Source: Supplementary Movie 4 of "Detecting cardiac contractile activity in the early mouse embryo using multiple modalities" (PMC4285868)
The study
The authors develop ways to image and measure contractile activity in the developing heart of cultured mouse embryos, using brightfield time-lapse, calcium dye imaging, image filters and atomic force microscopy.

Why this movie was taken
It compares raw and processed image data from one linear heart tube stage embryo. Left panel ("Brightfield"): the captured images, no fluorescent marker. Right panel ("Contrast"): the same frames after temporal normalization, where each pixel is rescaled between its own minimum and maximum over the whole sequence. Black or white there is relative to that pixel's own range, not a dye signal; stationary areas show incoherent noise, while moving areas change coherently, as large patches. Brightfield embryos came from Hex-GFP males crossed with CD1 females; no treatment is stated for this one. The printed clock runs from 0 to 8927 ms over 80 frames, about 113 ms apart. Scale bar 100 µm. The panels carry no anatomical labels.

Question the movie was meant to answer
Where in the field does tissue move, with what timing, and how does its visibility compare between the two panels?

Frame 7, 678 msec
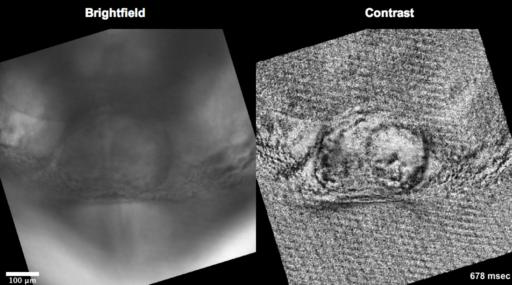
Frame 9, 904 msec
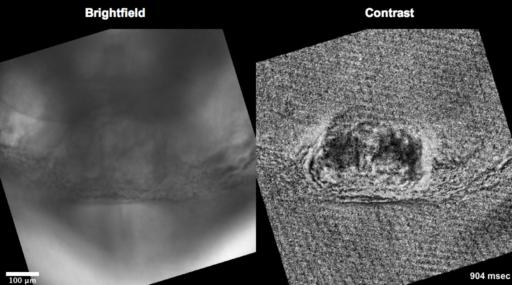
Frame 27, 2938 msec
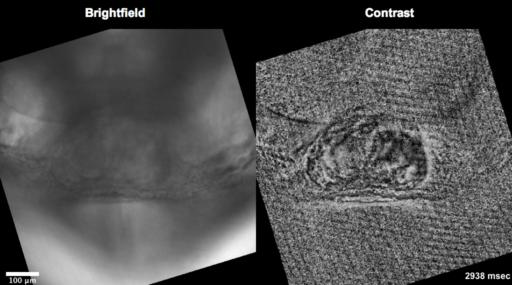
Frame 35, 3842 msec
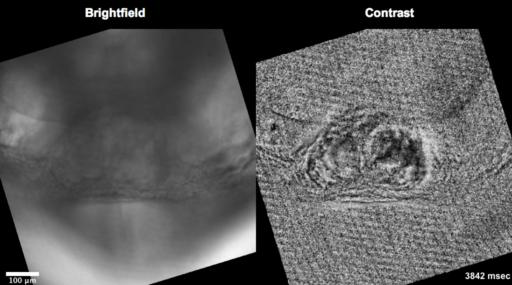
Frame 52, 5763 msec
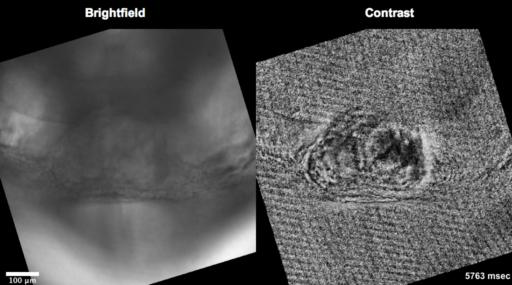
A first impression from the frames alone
Both lobes, not only the lagging one, seem to shorten and relax caudal to rostral, meeting at the rostral midline. Seen: at shortening onset (frames 7, 41, 50, 75) the caudal outer parts of the lobes are near their minimum, while a continuous bright dome still spans the rostral midline, including the rostromedial part of the leading lobe. In early relaxation (frames 1, 43, 77) the order appears again: the caudal part of the leading lobe has partly recovered while its rostral part is still dark. In the kymograph the lagging lobe's dark bands slant in the same sense in every beat, by about one to two frames over roughly 100 µm. That corresponds to an apparent mechanical speed of roughly 0.4-0.9 mm/s. Established: calcium transients are reported to run caudal to rostral once the tube forms. Inference: two waves entering from paired inflow limbs may converge near the arterial pole, giving a peristalsis-like squeeze before valves exist. The slant in both lobes is harder to explain by one lobe tilting, although pitch of the whole tube remains possible.

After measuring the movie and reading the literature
Early heart squeezes from tail end toward head
In this one early mouse heart both sides darkened, and recovered, roughly 50 to 140 milliseconds earlier toward the tail end than toward the head end in all nine beats, as expected from the known tail-to-head calcium wave; whether two waves meet at the midline remains open.

Wall strain, calcium and depth could not be tested in this movie; everything here is brightness timing in one embryo.

The question was whether each half of the early heart tube contracts as a block or in sequence from its caudal inflow end to its rostral end. The sequence is there in 9 of 9 beats. In the left lobe the rostral part darkens 112±32 ms after the caudolateral part and recovers 100±29 ms later; in the right lobe the delays are 50±21 and 64±18 ms. The unprocessed panel gives the same order in 9 of 9 beats, so the contrast filter did not create it.

The caudal end is first both to change and to recover. One shared movement would retrace its path, and a one-component model does fail. Translation, stretch, tilt and focus together explain 34% of the variation, but that model assumes small motion, so tilt is weakened rather than excluded.

One part of the reading needs correcting. The bright rostral dome is not tissue waiting at rest. It brightens above its resting level in 9 of 9 beats, and the rostral lobes brighten first in 7 to 9 of 9. Their first movement is as early as the caudal one, and pixels that brighten show almost no rostral slope. So only darkening and recovery are clearly delayed, and the apparent speed of about 0.7-1.0 mm/s is not a conduction speed. Passive push or stretch of the rostral wall would explain the early brightening, but is untested.

Meeting at the midline is the weakest part. In its favour, the right lower corner darkens with the left caudal part (-2±11 ms) and before the left rostral part in 9 of 9 beats, and in the calcium movie of another heart both caudal horns start together with the rostral midline 161±28 ms later, 15 of 15 beats. Against it, once tilt and focus are modelled the right corner is no longer early. In the brightfield series of one embryo, right caudal tissue moved after left rostral tissue in 26 of 28 beats, and at 13 h the right side ran backwards in 9 of 10. The left side was caudal to rostral in 28 of 28.

The source paper plots only left against right here, with the right leading; Figure 2's compass places embryo right at image left. It reports calcium progressing across the tube without direction. PMC5059139 states that transients become caudal-rostral as the tube forms. This is therefore a mechanical example of a known order. Fast imaging in depth with calcium would settle the rest.

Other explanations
1. Rigid translation or tilt. Translation explains 4%, affine 20%, affine with uniform and tilted focus plus gain 34% of folded variance; the residual keeps left caudal before left rostral, but the early right lower corner is lost (181 ms, later than right mid 113 and rostral 147), so this rival can account for the corner timing. Linearised, so not excluded. About 12% as the main cause.

2. Biphasic brightness: rostral areas rise before falling, delaying their half-crossing. Seen in 7-9 of 9 beats. Probably inflates onset delay (about 60%); sole cause about 10%, since recovery is late too.

3. Line-by-line readout: at most about 15 ms over 100 µm if a whole frame took 113 ms; emCCD detector. Under 2%.

4. Contrast scaling: rejected, raw panel agrees 9/9.

5. One wave crossing from image left to right: fits Video2 in 26/28 beats; in the main movie it needs the early right corner to be passive or tilt. About 50%.

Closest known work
Nearest: PMC5059139 (opened, passages): mouse calcium transients run laterally across the crescent and switch to a more caudal-rostral propagation as it fuses (data not shown). Same stage and direction. What is left as new is only within-lobe timing of wall motion in one heart and the early rostral brightening.

PMC4285868 (source, opened): left-right lag and calcium progression. PMC7403774 (opened, passages): regional pumping and cited conduction of 0.2-10 mm/s at E9.25; older, looped. PMC9409458 (opened, passages): review citing travelling contraction in chick tube and doubts on peristalsis. PMC5731822, PMC5715694: seen in search, not opened.

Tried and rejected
Contrast filter artefact: rejected. Rolling readout: rejected by size. Identical consecutive frames: none. Single common motion: rejected. Small rigid motion with tilt and focus: insufficient, not excluded. Convergence as a general rule: rejected by Video2. ROIs on the left caudal edge, midline and right lateral rim gave multiple crossings and were dropped. Video2's clock (7 ms per frame) would give about 70 ms beats, against Figure 2's beat rates, so frame units were used.

